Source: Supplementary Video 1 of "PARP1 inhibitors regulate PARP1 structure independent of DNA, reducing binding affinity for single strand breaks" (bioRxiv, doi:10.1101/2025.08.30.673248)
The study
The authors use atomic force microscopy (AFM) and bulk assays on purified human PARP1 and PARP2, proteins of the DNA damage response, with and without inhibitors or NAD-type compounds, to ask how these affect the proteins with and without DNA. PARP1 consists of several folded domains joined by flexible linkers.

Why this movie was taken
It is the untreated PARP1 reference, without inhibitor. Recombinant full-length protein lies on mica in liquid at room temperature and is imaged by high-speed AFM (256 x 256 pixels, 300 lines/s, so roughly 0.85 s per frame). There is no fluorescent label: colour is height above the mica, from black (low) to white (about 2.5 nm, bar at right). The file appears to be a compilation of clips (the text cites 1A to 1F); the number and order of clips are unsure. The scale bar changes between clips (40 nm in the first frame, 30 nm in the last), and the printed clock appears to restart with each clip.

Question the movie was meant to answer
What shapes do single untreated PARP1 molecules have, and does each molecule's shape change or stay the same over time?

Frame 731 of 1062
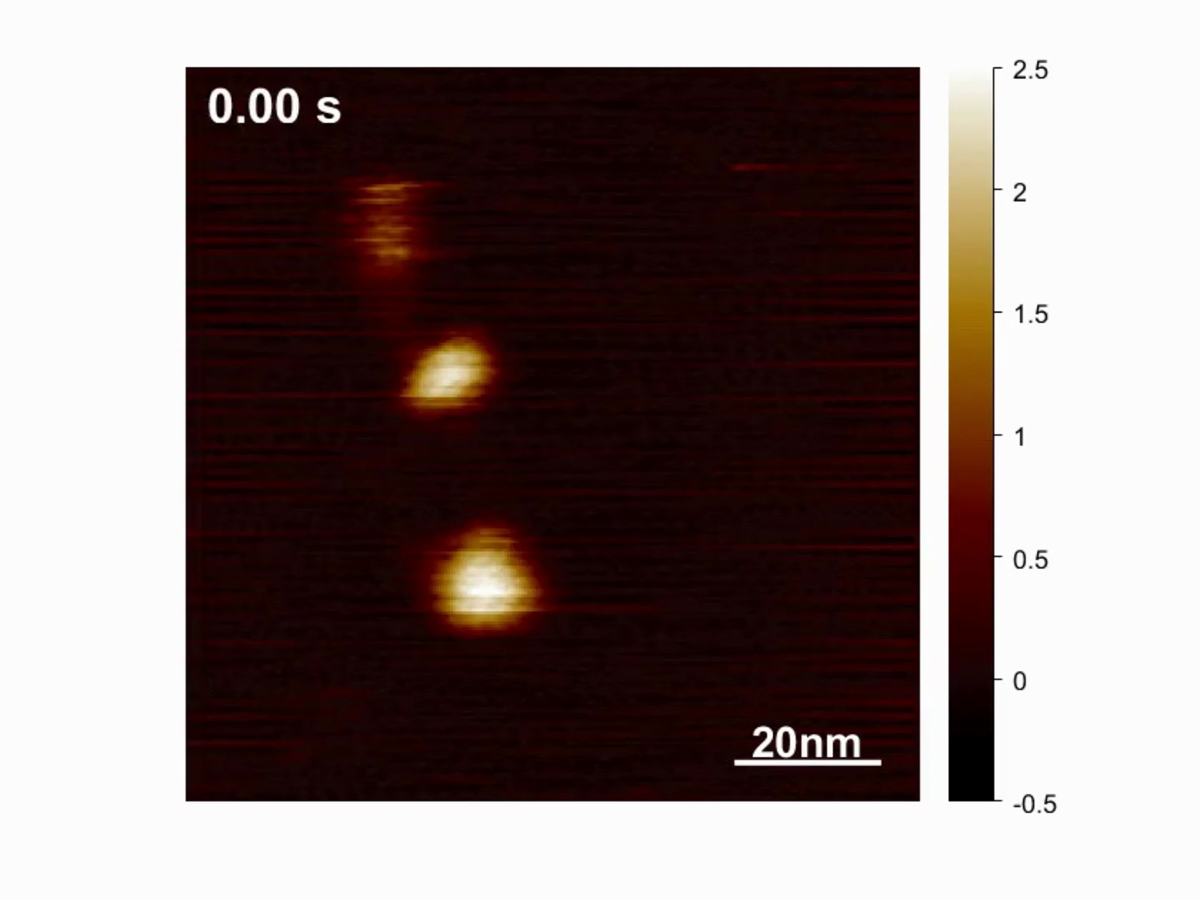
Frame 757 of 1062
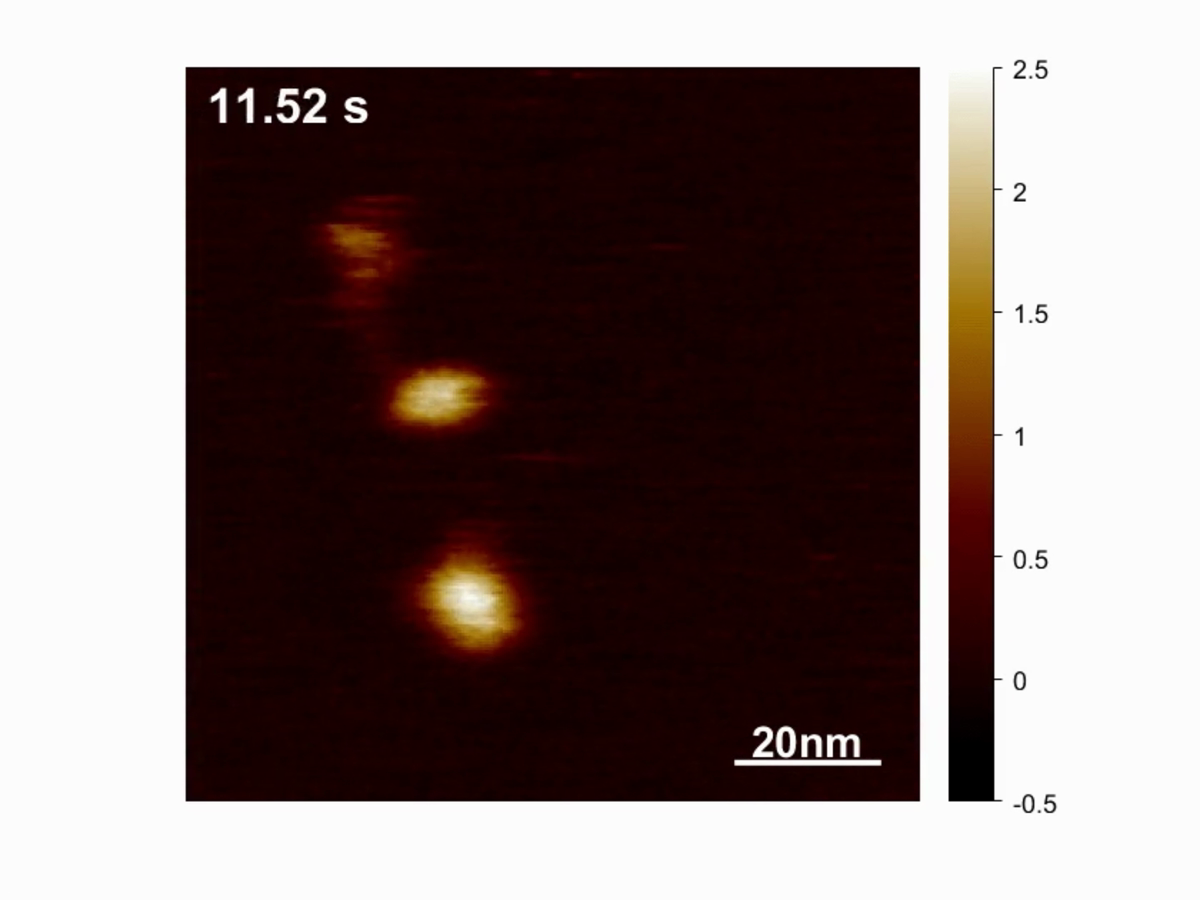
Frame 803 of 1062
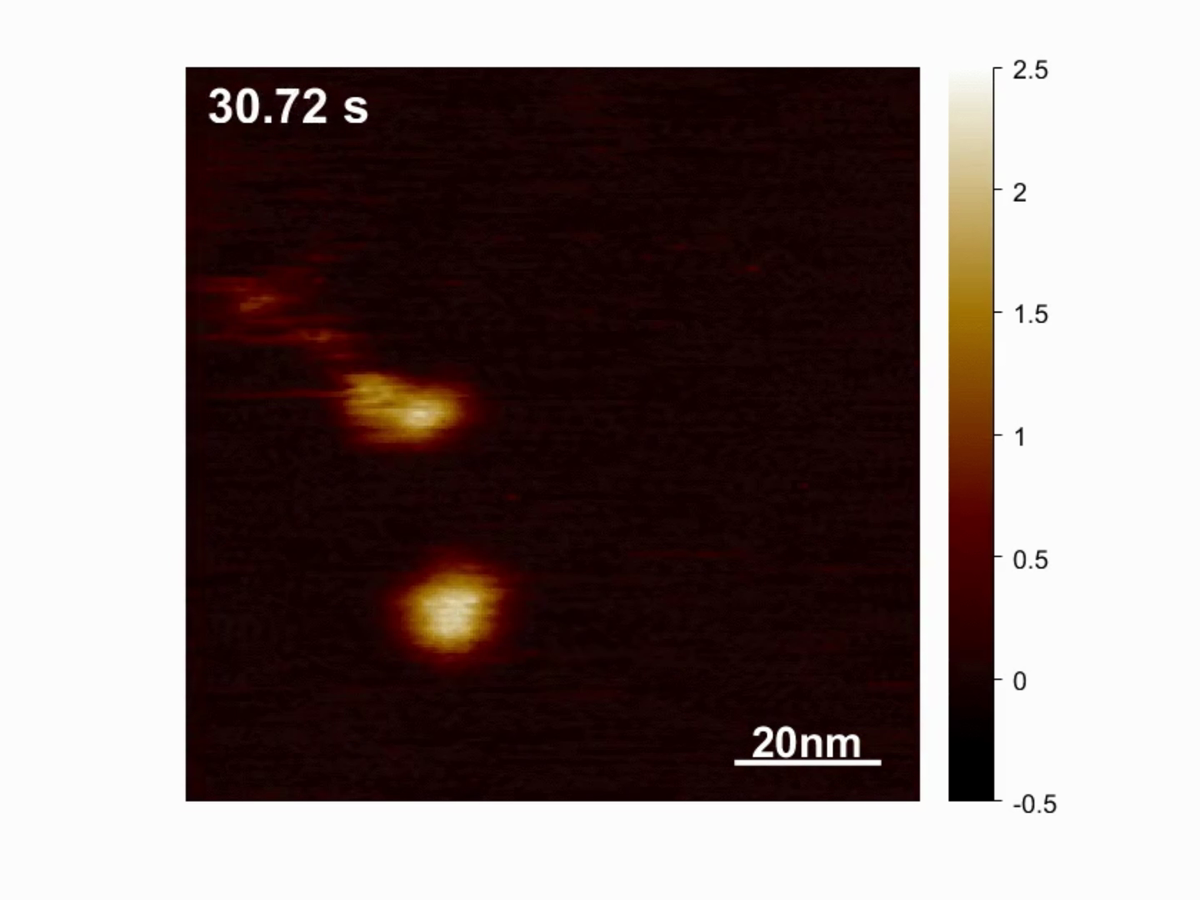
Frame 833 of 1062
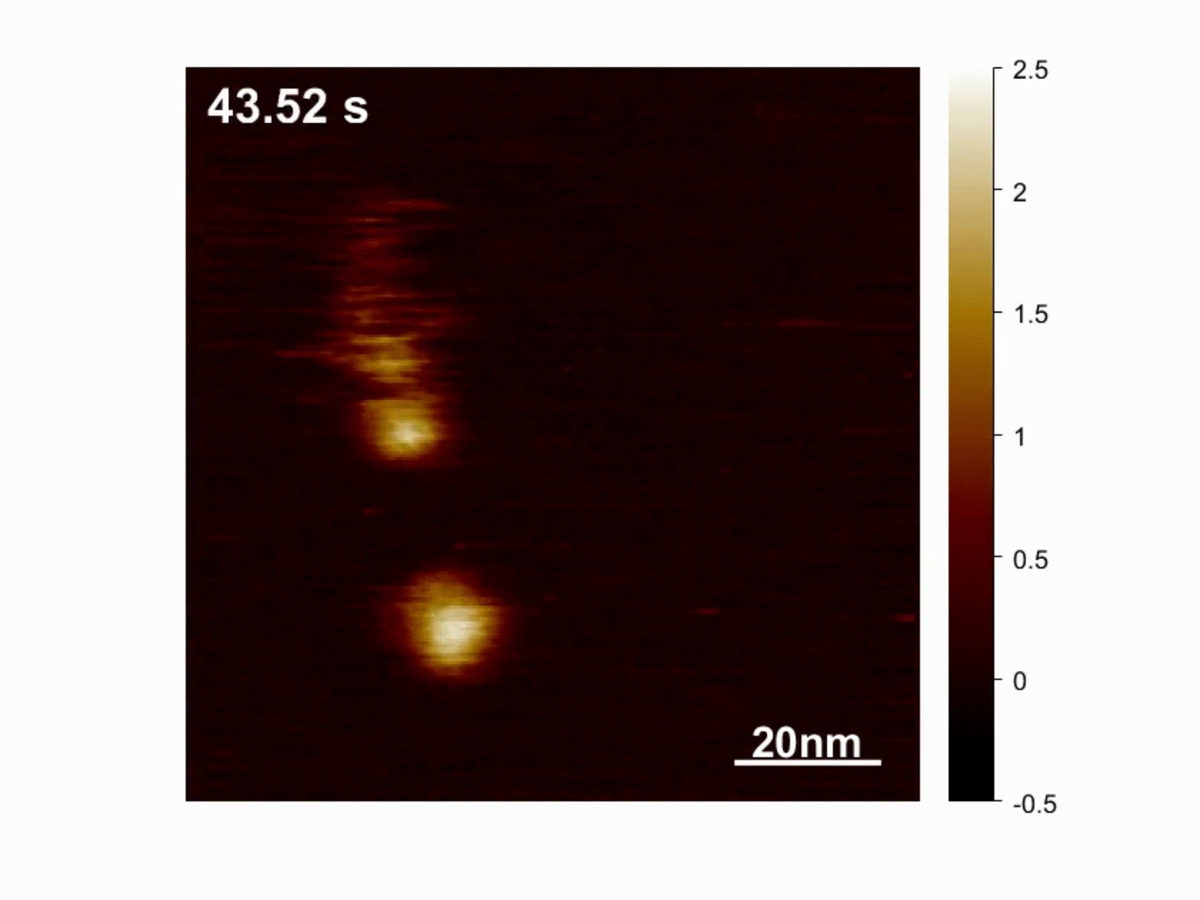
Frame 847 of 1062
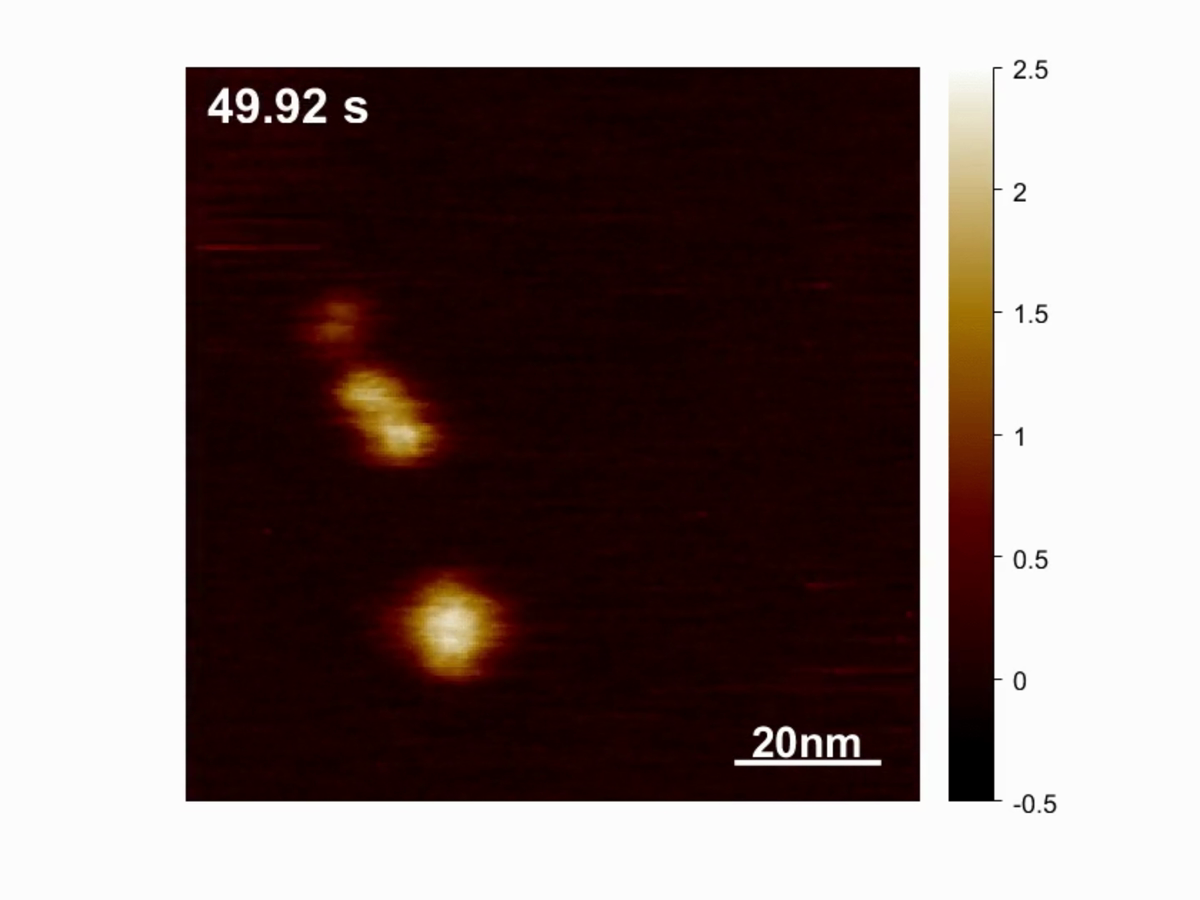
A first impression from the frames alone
One PARP1 behaves as at least three parts, with an inner contact that makes and breaks while the outer part sweeps. Seen: two clusters at first, separate low pieces near 24 s, a nearly gathered body at 33–37 s, a streaky chain at 43.5 s, inner parts merged at 47.4 s, then two touching lobes plus a low outer spot at 49.9 s. This hierarchy (sticky inner joint, loose outer joint) goes beyond a single hinge between two lobes. Inference: more than one flexible linker is active, and one domain cluster can dock on and leave another within seconds. The parts cannot be assigned to named domains, and one mobile part caught twice could imitate an extra piece in single scans.

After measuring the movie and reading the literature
A DNA-repair protein moves as three parts
In one untreated PARP1 molecule, part of a loosely tethered arm appears to settle onto the stable body while a smaller end piece stays loose, which a single hinge between two pieces does not easily explain.

What cannot be settled here comes first: this is one molecule and one lasting docking event, and the tests that would decide (faster scans, domain deletions or tags, a repeat molecule) cannot be run on these files.

PARP1 is a chain of folded domains on flexible linkers. In clip 1E a compact molecule sits beside an open one and serves as an internal control. For the first 15 s or so the open molecule is a stable body with a separate arm, 151 and 85 nm3. From frame 773 the arm at times resolves into pieces; at 787 one piece touches the body (36 nm3) and another lies further out (49 nm3), and at 791 they are together again, off the body. At frame 803, about 30.7 s, the body's edge gains material: volume within 11 nm rises from 172±7 to 216±18 nm3 (change-point p<0.001), and within 9 nm 14 of 16 later scans exceed the early maximum. The whole molecule (282±20 to 288±35) and its neighbour (260±11 to 253±13) do not change. Mass therefore seems to move from arm to body. In 847 two touching lobes and an outer spot are resolved together with a normal total.

Several results go against this. No step is significant within 7 nm of the peak; 821 and 833 fall back to early values; 845 shows two peaks only, and its third-Gaussian gain is little above an early control; four scans are overfull, as an arm scanned twice would give; and the late lower lobe is smaller than the early body, so the body may have rearranged. I keep 'at least three parts' at 0.75 and 'docking' at 0.6. 'Makes and breaks' narrows to one brief touch and one docking, with no clean separation afterwards.

No accepted repeat came from 5 other movies. None of 22 printed PARP2 tracks is persistently three-peaked, as expected without zinc fingers and BRCT, but the counter sees three peaks in only 4 of 40 scans of the 1E molecule itself. Two of 7 talazoparib tracks are many-peaked on a noisy background and stay undecided.

The paper reports single-lobed, two-lobed and extended forms that interchange, plots circularity and draws several beads; I found no three-part sequence. Independent domains with at most transient contacts in free PARP-1 are established (PMC4678113). What is left as new is a single time sequence in which such a contact lasts about 20 s while the end stays loose. Cause, domain identity and any role of tip or mica are untested. It is a lead, and ordinary in kind.

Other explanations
1) Two-part molecule with the arm scanned twice. For: arm pieces lie about 11-27 scan lines (0.05-0.14 s) apart, possible in any single scan; 779, 805, 829, 833 have excess volume; same-line test does not decide. Against: 787 and 847 have normal totals; lasting step with conserved total. 0.15.
2) Body itself opens into two lobes while the arm merely shrinks or is under-sampled by motion. For: late lower lobe smaller than early body; near-equal lobes at 821 and 847; step only in wider circles. Against: total is conserved and connected body volume rises. As sole cause 0.15; as a contribution 0.35.
3) Second particle or a broken PARP1. For: a fragment would conserve total mass; image alone cannot exclude it. Against: total near the compact neighbour, faint bridge in early fits, arm within about 25 nm for 50 s. Intact second molecule 0.03; fragment 0.05.
4) Tip- or mica-driven sticking. Does not change part count; may set docking; 0.4 as a contribution, untestable here.
5) Drift, height rescaling, gain. Against: compact molecule in the same scans is steady. 0.02.

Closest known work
Nearest: PMC4678113 (Eustermann 2015; opened, passages): free PARP-1 domains behave independently on flexible linkers (citing Lilyestrom 2010, not opened); partial interfaces without DNA do not form 'except perhaps transiently'. Same: several joints, transient contacts anticipated. New here: one single-molecule time sequence in which such a contact seems to form and last about 20 s.
PMC9630430 (smFRET 2022; opened, passages): F1 and F2 show no interdomain interaction without DNA; concerns DNA-bound assembly.
PMC7731963 (APOBEC3G HS-AFM; opened, passages): two domains fluctuate between globular and dumbbell; same kind, other protein, two parts.
PMC5681550 (Cas9 HS-AFM; abstract only) and PMC13320883 (PARP1 on chromatin 2026; abstract only): not free PARP1 dynamics.

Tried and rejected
Drift, rescaling, saturation: compact neighbour is steady. Second full-size particle: total too small. Same-line test for two arm pieces: mostly body plus arm, does not decide. Step within 7 nm: not significant (p=0.18). Gaussian volumes of touching lobes: unstable, not used for domain mass. Frame 845 as a clean three-part scan: withdrawn, two peaks only. First survey returned no output, rerun as a check with a peak counter too weak for its negatives to carry much weight. Clip 1A and the talazoparib tracks: not accepted as repeats, not excluded either.

